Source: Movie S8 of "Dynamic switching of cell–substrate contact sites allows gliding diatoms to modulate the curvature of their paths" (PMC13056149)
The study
The authors ask what sets the shape of the path of Craspedostauros australis, a rigid-walled diatom that glides on surfaces. Adhesive strands are secreted through slits in the cell wall called raphes; each valve has two raphe branches, separated by a central nodule. They combine cell tracking, electron microscopy of cell walls, interference reflection microscopy (IRM) and modelling.

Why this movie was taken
It is a further IRM example of an individual motile cell in seawater medium on a coated glass coverslip, with no drug or mutant. IRM is label-free: light reflected from the glass and from the cell wall interferes, so the grey signal depends on the distance between cell and glass; a black-and-white striped signal is used as a proxy for contact. Circles mark detected contact sites; lines are their tracks, coloured differently only to tell them apart. Single panel, 60x objective, 0.25 frames per second (one per 4 s); printed clock 0 to 1376 s. Scale bar 20 µm.

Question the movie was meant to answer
Where does the cell contact the glass over time, and how does this relate to its movement?

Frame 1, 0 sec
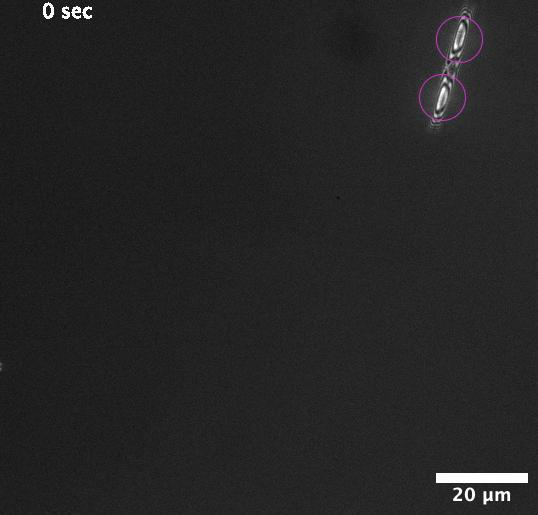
The diatom is resting on the glass at two places at once, one on each side of its middle. *Craspedostauros australis* lives inside a stiff silica wall, so it cannot crawl by changing shape. In the usual model for raphid diatoms, it secretes mucilage strands through the raphe slits. These stick to the surface, and actin–myosin motors beneath the slit are thought to pull them along the raphe, driving the cell the opposite way. Each valve has two raphe branches separated by the central nodule, so where strands grip, and which branch is engaged, could decide whether the cell runs straight, turns, pivots or reverses. The movie asks this by following the contacts as the cell moves.

At the start, the cell is about 27 µm long, and its two detected contacts lie roughly 13 µm apart, about one per half. That fits one contact zone on each raphe branch. The striped signal is strong in both halves and weaker at the middle, so the wall around the nodule probably arches slightly away from the glass. Fine fringes at both tips suggest the wall curves upward there. IRM reports wall-to-glass distance, not the strands or their pulling force, and with no tracks yet, neither direction nor the driving branch can be known.

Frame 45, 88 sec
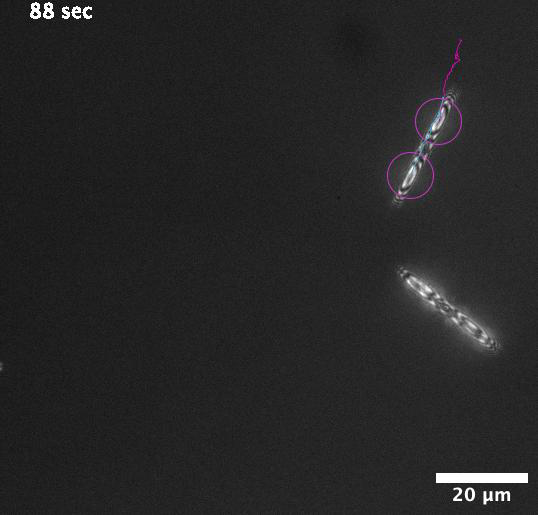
The tracked diatom stays gripped through both halves while its drive falters and then recovers in a sudden jump. It advances about 4 µm in the first 16 s, so it was moving almost from the start rather than resting. Next, it creeps only about 3 µm over 40 s, with small back-and-forth kinks in its track. It then covers about 9 µm in the final 16 s, but some 6 µm of that comes in the last 4 s step (about 1.5 µm/s). Both contacts persist, still about 13 µm apart, so losing contact does not explain the stall. More likely, motors on the engaged strands pulled weakly or against one another until one direction won. Jerky drive is known from beads moved along the raphe, where abrupt episodes are attributed to strands snapping elastically (PMC11420354), but frames 4 s apart cannot test that here.

The cell glides tip-first, and the rear contact largely follows the front contact's path as the axis turns by about 10°. That suits traction directed along the raphe.

A second diatom crosses at about 1.7 µm/s on average, with striped signal in both halves too. Similar contact can therefore accompany very different speeds. The cells never touch, so collision did not trigger the speed-up.

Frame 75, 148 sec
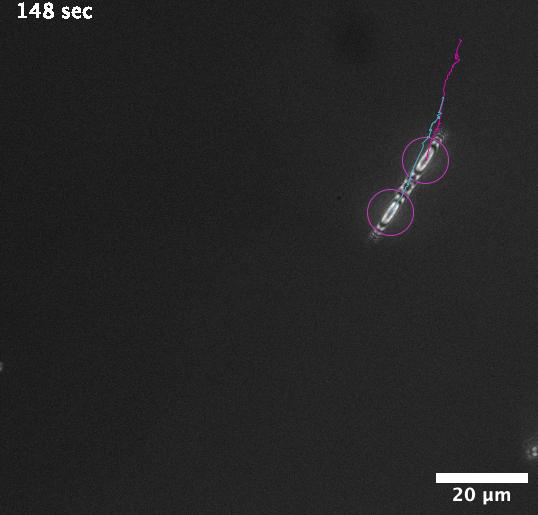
The diatom stalls again and then surges, this time turning as it goes. Over the first 48 s it creeps only about 3 µm, then covers about 6 µm in the last 12 s, over 4 µm of it in one 4 s step (about 1.1 µm/s). Both halves keep their striped contact signal, still 13–14 µm apart, so the motors or strand engagement probably changed rather than the contact.

The axis stays steady during the creep and swings about 6° during the surge. The leading contact moves nearly along the cell's axis, while the trailing contact swings outward and ends over 1 µm to the side of the front's path. So the rear no longer follows the front closely, as I described earlier. This fits stronger guidance or traction under the leading half, with the rear strands allowing sideways slip, but IRM cannot show which branch pulls.

The second diatom slows well below 1.7 µm/s and turns before leaving view, so its glide was not steady either.

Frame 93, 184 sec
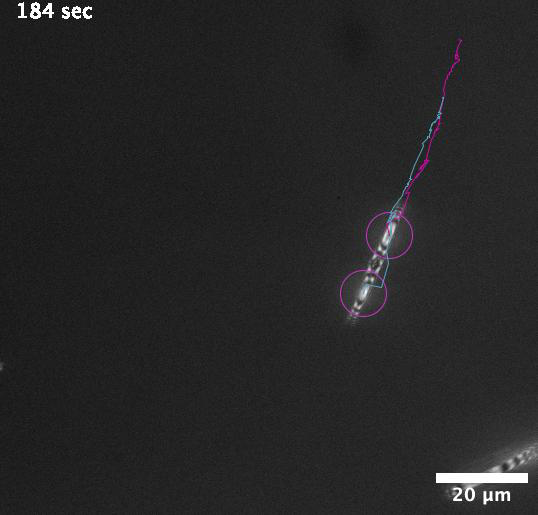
The diatom has let go with its leading half, pivoted on the trailing half, and landed on a new heading. It first gains only about 2 µm in 20 s, slipping about 2 µm back and forth along its axis as the stripes blur. The leading contact blurs at 168 s and is gone at 172 s, when that half is just a haze. The trailing half stays striped, and so does another cell on the glass, so this is probably a real tilt upward rather than lost focus.

By 176 s the front is down again and the axis has swung about 12°. The same tip leads, and the cell runs at roughly 1.2 µm/s from 172 to 184 s, its longest fast stretch so far. Perhaps the leading strands had been resisting, and their release let the trailing branch drive, though IRM cannot show force.

One gripped branch is therefore enough to hold and steer the cell, so my idea that the leading half dominates guidance does not hold here. The front's track also kinks sideways by about 3 µm before 184 s, hinting at another swing.

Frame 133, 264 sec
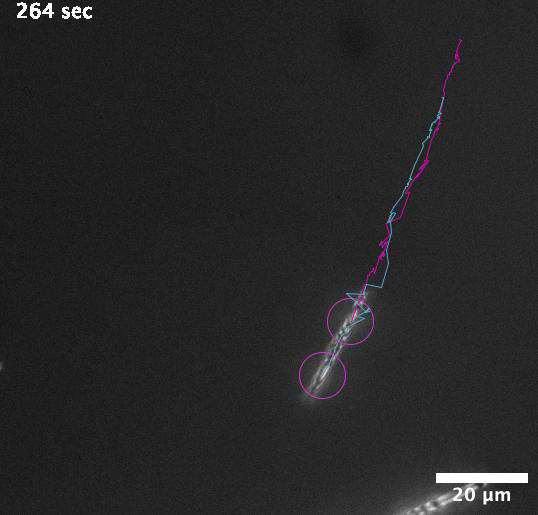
The diatom repeats its lift-and-pivot, but this time the lift stalls it rather than freeing it. By 200 s its leading half is only a haze, while the trailing half holds the glass and has advanced little more than 1 µm in 16 s. The axis has swung about 10°. The neighbouring cell keeps its stripes, so the half has really lifted.

The cell slips forward about 3 µm by 208 s, then almost stops until 224 s, its front visible only as weak fringes. Circles there probably mark wall nearing the glass rather than firm contact. At 228 s stripes briefly return to both halves, but the front lifts again at 232–236 s, so the first landing failed. By 240 s both halves are clearly striped once more and the axis is back near its 184 s heading. From 248 s the cell runs about 11 µm in 16 s (0.7 µm/s), same tip leading.

One branch anchors the cell, but my idea that releasing the front lets the rear drive is weakened: here sustained gliding returned only after a lasting re-landing. At 264 s the fringes run lengthwise, perhaps because the cell rolled slightly about its long axis.

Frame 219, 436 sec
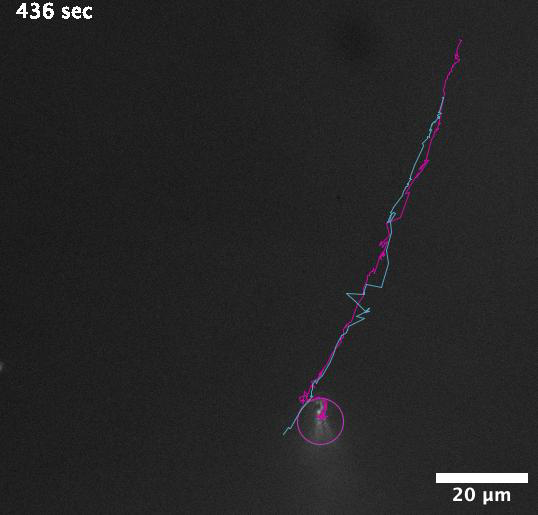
The diatom goes from gliding on two contacts to standing on its trailing end, and a fast glide gives way to a pivot and a slow creep. Until 292 s both halves are striped and it covers about 13 µm in 28 s (roughly 0.5 µm/s). By 300 s the leading half is haze again. The trailing half alone still carries the cell 5–6 µm farther by 316 s (roughly 0.35 µm/s), nearly straight ahead, before it stalls. The circle that returns over the front at 320 s sits on haze, so it does not mark firm contact.

This lift lasts over 130 s and goes further than the earlier two. The striped footprint shrinks from nearly the whole cell to the last 5–7 µm, while the far end fades almost from view, suggesting a steeper tilt. Between 352 and 376 s the cell swings roughly 35° about that foothold. The foothold then creeps about 4 µm along the new heading in 60 s, rear tip included.

Strands near the rear raphe end probably hold and slowly pull the cell, leaving the free end to swing by uneven strand pull, water motion, or both. My link between re-landing and sustained gliding is therefore only partial: one branch can drive the cell, but on this small foothold it does so slowly.

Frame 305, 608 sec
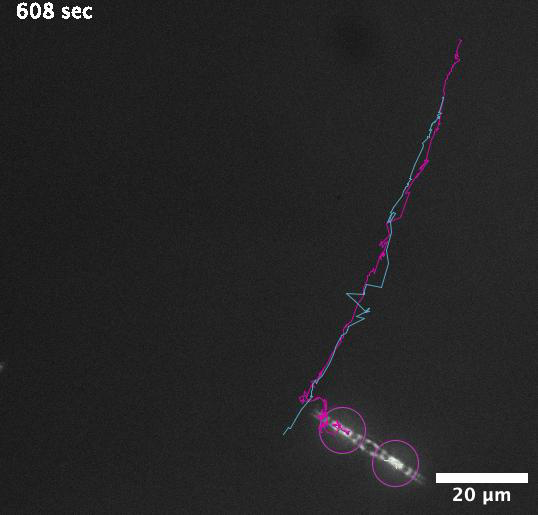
The diatom ends its long tethered phase by swinging onto a new heading and laying its free half back down. Until 520 s only the trailing end stays striped and the rest is haze, so that small foothold has held the cell for over 200 s, creeping only a few micrometres since 436 s. Between about 508 and 540 s the axis swings roughly 50° in the same sense as the earlier pivot, while the free half is still hazy. By 580 s stripes run through both halves, so most of the turn came before firm contact.

The new heading is nearly 90° from its former path, and the contacts are again about 13–14 µm apart, consistent with both raphe branches re-engaging.

The cell advances roughly 4 µm by 580 s, then sits about 1.5 µm farther back at 608 s despite two striped contacts. Two contacts therefore do not guarantee gliding, just as one did not prevent it earlier. Probably the strands on the two branches now pull against one another, though IRM cannot show force. In this species two raphid myosins can move in opposite directions in the two halves, mainly in slow cells that keep changing speed or direction (PMC11420354).

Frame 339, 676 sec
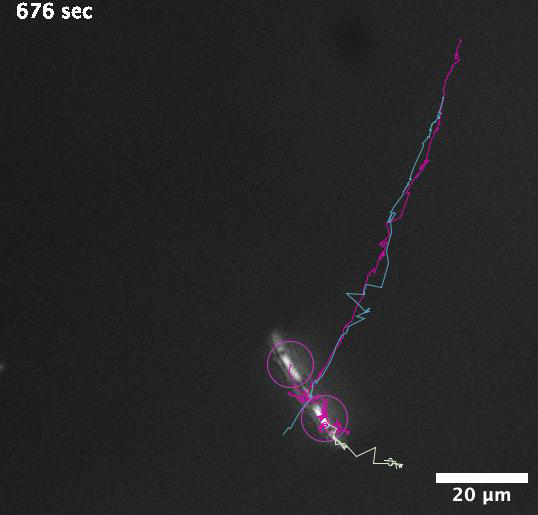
The diatom has reversed: the end that tethered it through the long pivot now leads, and the former front trails. The small backward step at 608 s was therefore probably the start of this switch. The cell creeps until 620 s, runs about 12 µm by 640 s (0.6–0.7 µm/s), slips back about 3 µm by 656 s, then advances another 8 µm or so by 676 s.

Signal stays in both halves, with contacts about 13–14 µm apart, so the reversal needed no visible lift-off. A change in the net direction in which motors pull the strands is more likely, and the backslip fits opposing pulls not yet settled.

The axis turns about 25° overall, but unevenly. First the rear swings sideways while the new front moves nearly along the axis; by 640 s the front has slipped sideways instead. Neither branch guides consistently. Fringes turn lengthwise at times, perhaps because the cell rolls slightly and changes its grip.

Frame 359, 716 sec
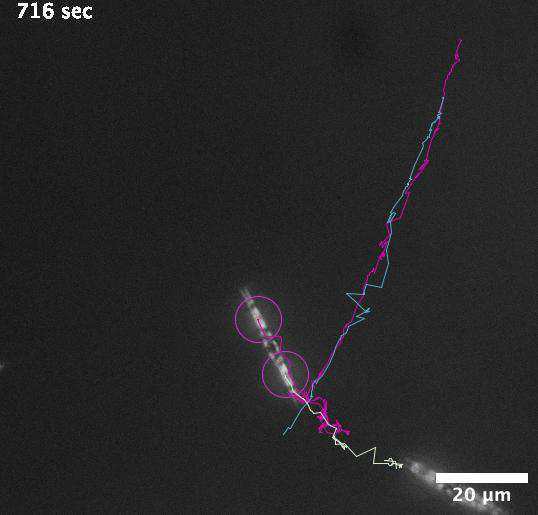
The diatom keeps the direction it chose at the reversal, advancing in two short bursts separated by a stall and changing its seating on the glass. It covers about 6 µm by 688 s, barely moves until 696 s, then shifts to a new line and gains about 4 µm by 712 s before pausing again. Both contacts persist, 13–14 µm apart, with no new backslip.

The axis swings about 12° during the first run, the two halves slipping to opposite sides. Between 696 and 704 s it turns back about 7° and the front steps roughly 3 µm sideways. Over that step, broad lengthwise fringes give way to narrow cross-stripes that extend closer to the middle. The cell probably rolled onto its raphe-bearing face, which supports the rolling suggested earlier. Better seating did not prevent the final pause, so motor activity or strand engagement probably matters too.

Another diatom arrives, at first at about 2 µm/s, but remains well separated, so collision did not cause the shift.

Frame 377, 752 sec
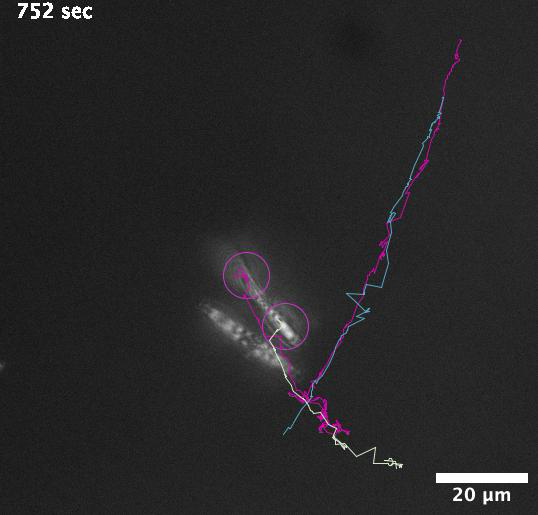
The diatom runs briefly on both contacts, then lifts its leading half and stalls, pivoting on the trailing half. It covers about 6–7 µm from 720 to 728 s (roughly 0.8 µm/s). By 736 s its front is haze while the rear keeps bright stripes. The axis has swung about 12° by 752 s, and the anchored end has shifted only about 2 µm since 736 s. Faint lengthwise fringes then return along the lifted half, so it may be tipping back down, but it has not clearly regained contact.

Before the reversal, this same end was the tether and the other end lifted. Either raphe branch can therefore anchor the cell, and lifting so far follows the leading position rather than one defective end.

This time a neighbour may have contributed. It approaches at about 2 µm/s, comes within a few micrometres of the rear as the lift appears, slows below 0.5 µm/s, then speeds off alongside. The rear's small shift is away from it, so a push or shared strands is possible, but contact is not resolved.

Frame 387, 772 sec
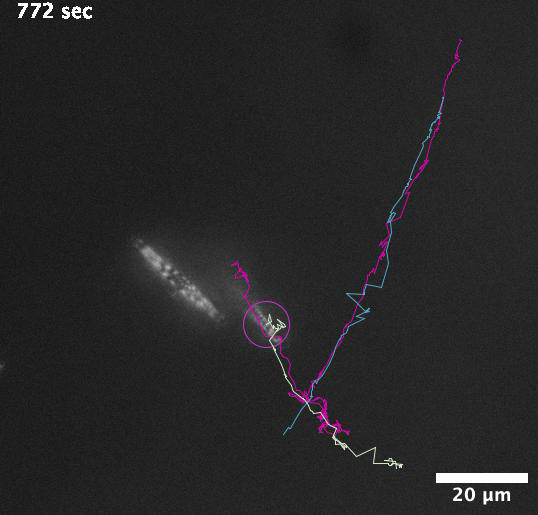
The diatom fails to re-seat its leading half and tips up again onto the trailing end. From 756 to 768 s, lengthwise fringes and haze under the front suggest wall held close to the glass, perhaps on a rolled edge, so the circle there probably did not mark firm contact. Meanwhile the cell creeps only about 4 µm (roughly 0.25 µm/s).

By 772 s the front has almost vanished within 4 s and its contact is lost, leaving a short, dimmer, cross-striped patch at the rear. The neighbour's stripes stay sharp, so this is a real tilt. The return of cross-stripes suggests the cell rolled back onto its raphe-bearing face as it tipped. This is the second lift since the reversal's new front took the lead, or a deepening of the first.

The neighbour slows again to about 0.3 µm/s alongside, then leaves at nearly 2 µm/s. The final lift comes as the gap widens, which argues against a push; a strand tug remains possible.

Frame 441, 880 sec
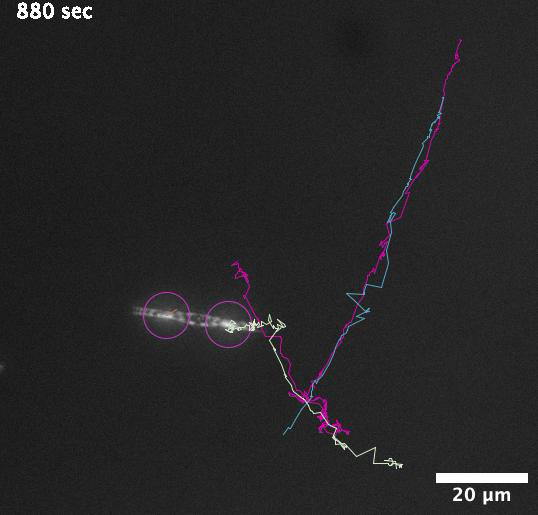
The diatom completes its second large tethered turn, pivoting on its trailing end and then setting the free half back down. Until 864 s only a short patch at the rear stays close to the glass and the other half is haze. The axis swings by about 50°, mostly between 828 and 860 s. Stripes run through both halves by 880 s, with contacts again about 13–14 µm apart, so both raphe branches can probably grip again.

The tethered contact shifts about 8 µm in 108 s, in small steps. Some of this is the footprint spreading or turning, but the rear tip itself advances about 5 µm toward the raised half. The foothold therefore seems to glide very slowly on one branch while the cell turns about it. The neighbour is over 30 µm away during most of the swing, so it did not drive the turn.

This pivot turns in the same sense as the one before the reversal, although the opposite end is the tether. The free end points in very different directions after the two turns, which argues against a steady current. Strand pull around the foothold is more likely, but two turns cannot establish a built-in bias.

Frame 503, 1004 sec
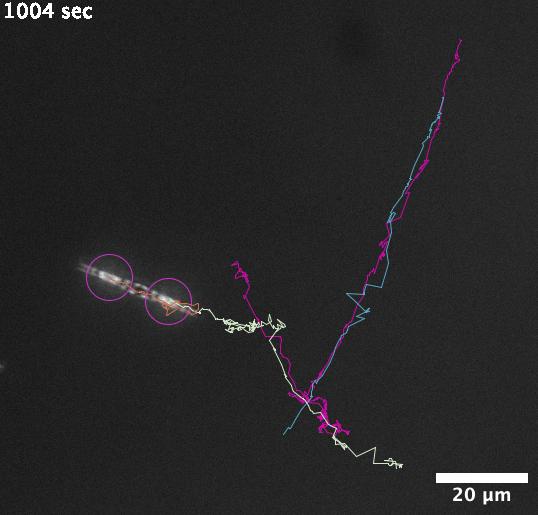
The diatom tries its new heading, backs up, then resumes gliding with the same end in front. Its front shifts nearly 3 µm mostly sideways by 900 s. By 920 s the whole cell has moved about 7 µm backward, then it recovers about 9 µm by 944 s. This is its largest backslip yet, and travel both ways is mainly along the cell, so switching between opposing raphe-directed pulls is more likely than passive drift.

At 920 s the cross-stripes give way to blurred lengthwise fringes in both halves. The cell probably rolled or lifted slightly, but the order of that change and the motor switch is unclear.

By 944 s stripes are restored in both halves, yet the cell soon slows to 1–2 µm over 24 s before gaining about 7 µm from 984 to 1004 s (roughly 0.35 µm/s). Good seating again permits travel without guaranteeing it. The rear now passes through ground the front covered, consistent with guidance along the raphe when both halves are down.

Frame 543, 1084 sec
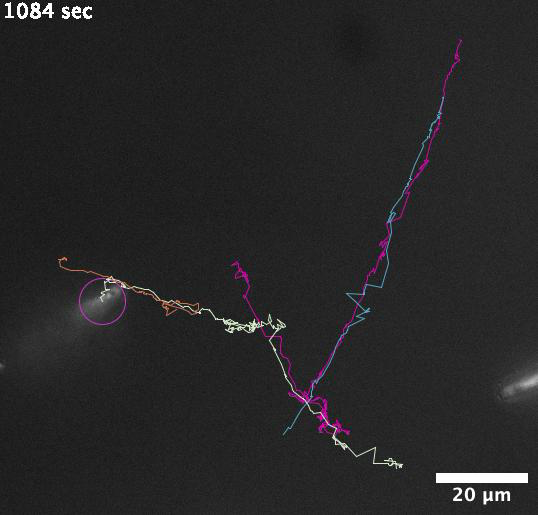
The diatom's renewed glide ends in a third large tethered turn: it stalls, its leading half lifts, and the cell swings about its trailing end. It covers about 6 µm by 1016 s (0.5 µm/s), with stripes in both halves. By 1032 s the front's stripes are blurring, although the cell has gained another 5 µm or so. It then stops, and at 1036 s both halves are clearly striped again. Only at 1044–1048 s does the front turn to haze and its contact disappear. The stall therefore came before this lift rather than from it, as at the first lift; opposing or failing strand pull may both stop the cell and let the front go.

Only a few bright spots at the rear end remain near the glass. The axis turns about 45–50° from 1056 to 1084 s, while that patch shifts about 5 µm toward the side where the free half now points and the rear tip follows by about 3 µm. The foothold is thus a creeping pivot rather than a fixed tether. The free half is still raised.

This is the third large turn in the same sense, so a bias in strand pull or raphe geometry becomes more plausible, though one cell cannot establish it. The only neighbour in motion is over 80 µm away, which rules out a collision.

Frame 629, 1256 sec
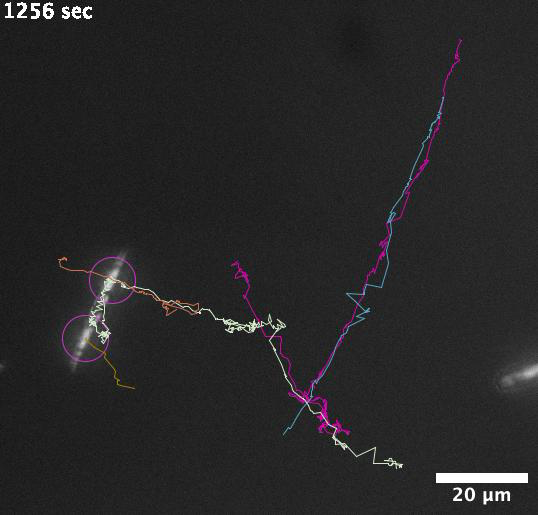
The diatom extends its third tethered turn, then lands and backs off with the tethering end in front. From 1084 to 1228 s the raised half sweeps roughly another 75° in the same sense. Until about 1176 s the foothold and rear tip creep along with it, always toward where the raised half points, at under 0.1 µm/s, so one branch seems to glide the cell slowly round a tight arc. Even the foothold is faint at 1200 s, while a passing diatom stays sharply patterned, so the tracked cell is probably steeply tilted. That neighbour stays well clear, so contact did not drive the turn.

By 1228 s lengthwise fringes outline the returning half, suggesting it lands on a rolled edge. By 1256 s both halves are striped, with contacts about 14 µm apart. The former tether has moved about 12 µm, nearly retracing its drift during the pivot, so the original front end leads again. This is a second reversal or an unusually long backslip, probably from a switch in net motor pull.

The axis also swings back about 40° as the cell re-seats and retreats. Any turning bias therefore seems limited to the tethered state, where one foothold leaves the cell free to rotate.

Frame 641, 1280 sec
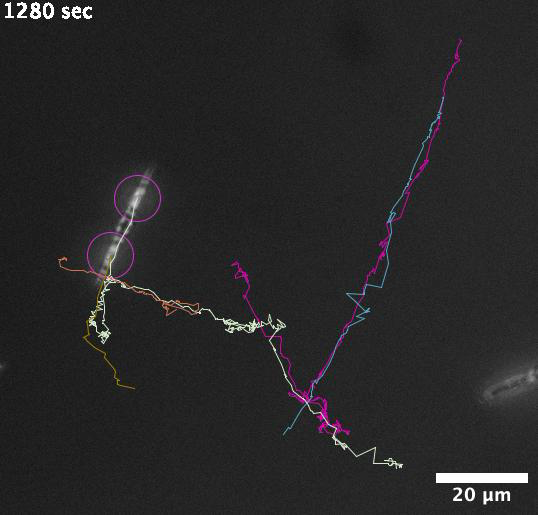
The diatom commits to the direction it took on backing off, so this was a true second reversal rather than a long backslip: the former tethering end keeps the lead with no turn back. It advances only about 1 µm in the first 8 s, then accelerates to cover about 15 µm from 1268 to 1280 s, peaking near 1.6 µm/s, on a par with its fastest earlier bursts.

Both halves keep their contact signal, still about 14 µm apart, so the speed-up did not need a new contact site. More likely, opposing motor pulls gave way to coordinated pull along the engaged raphe branches, though IRM cannot show force. The axis varies by only about 7°, and the trailing contact closely follows the leading contact's path, again fitting raphe-directed guidance with both halves down.

Fringes turn partly lengthwise in the leading half at 1276 s, so the cell may have rolled slightly, but this did not stop the run.

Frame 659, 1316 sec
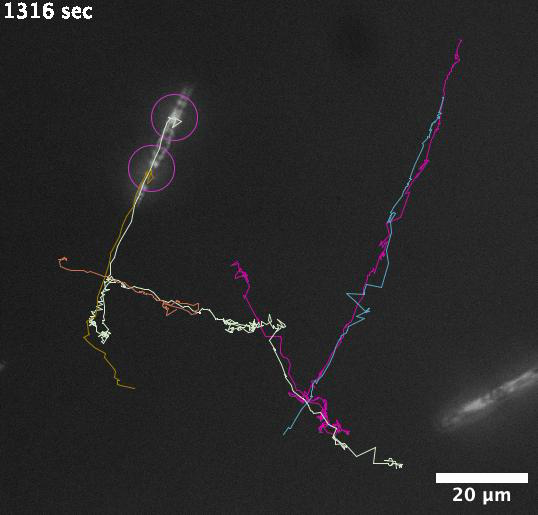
The diatom finishes its fastest run, then loses drive without lifting off and rocks sideways in place. It travels about 14 µm in the first 12 s, still at 1.1–1.3 µm/s, slows to roughly 0.4 µm/s by 1304 s, and then makes almost no forward progress. Contact signal persists in both halves, so this stall needs no raised front, unlike the tethered stalls. Reduced or opposing motor pull, or strands letting go, remains more likely.

During the run the rear follows the front's path to within about 1–1.5 µm, again consistent with raphe-directed guidance.

Between 1304 and 1312 s both contacts shift 2–3 µm sideways together, then come partly back by 1316 s, while the axis stays within about 3°. A pivot would have turned the axis, so the cell probably rolled about its long axis, moving the part of its rigid wall nearest the glass. The other moving diatom stays over 60 µm away, so it caused neither the stall nor the rocking.

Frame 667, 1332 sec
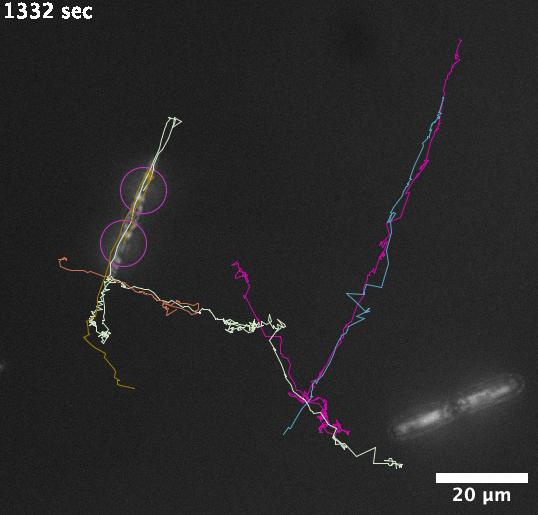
The diatom has reversed again, without lifting off. The former rear, the end that led between the first two reversals, now goes first. This is a third reversal, or by far the longest backslip yet. The cell travels about 17 µm in 16 s, holding roughly 0.9–1.3 µm/s from the first 4 s, so this direction takes over much faster than after the first reversal. The stall and rocking before it were therefore probably the hand-over, with strands pulled the new way winning.

Both contacts persist, roughly 12–13 µm apart, and retrace the outbound path to within about 1–2 µm while the axis stays within a few degrees. This fits raphe-directed guidance: with both halves held near the glass, reversing drive simply sends the cell back along its line.

Fringes blur and brighten at 1324 s, sharpen into off-centre cross-stripes by 1328 s, and dim by 1332 s. The cell probably rolls slightly as it glides, yet keeps its speed. The other moving diatom is over 60 µm away, excluding collision.

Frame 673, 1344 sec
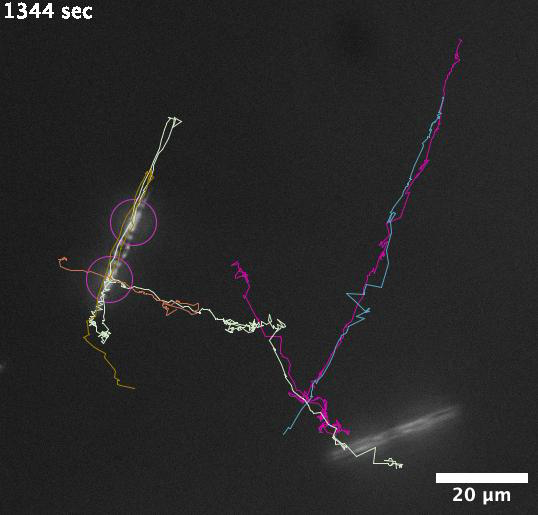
The diatom holds the direction of its third reversal through a brief loss of drive, which argues against this being just a long backslip. It moves only about 1 µm from 1332 to 1336 s, then roughly 2.5 µm and 4.5 µm in the next two 4 s steps, recovering to about 1.1 µm/s. Both contacts persist, about 12–13.5 µm apart, so neither the lull nor the recovery needed a front lift. A dip and recovery in coordinated motor pull, or strands releasing and re-engaging, is more likely.

The axis turns by only about 2° and the cell keeps following its outbound line, again fitting raphe-directed guidance. Its beaded signal lies off-centre, so it may still ride on a slightly rolled wall.

The other diatom, about 60 µm away, runs at over 2 µm/s, nearly stops, then resumes at about 1 µm/s. Its broad striped halves become narrow lengthwise fringes, probably because it rolled. Stop-start gliding and rolling are therefore not quirks of the tracked cell.

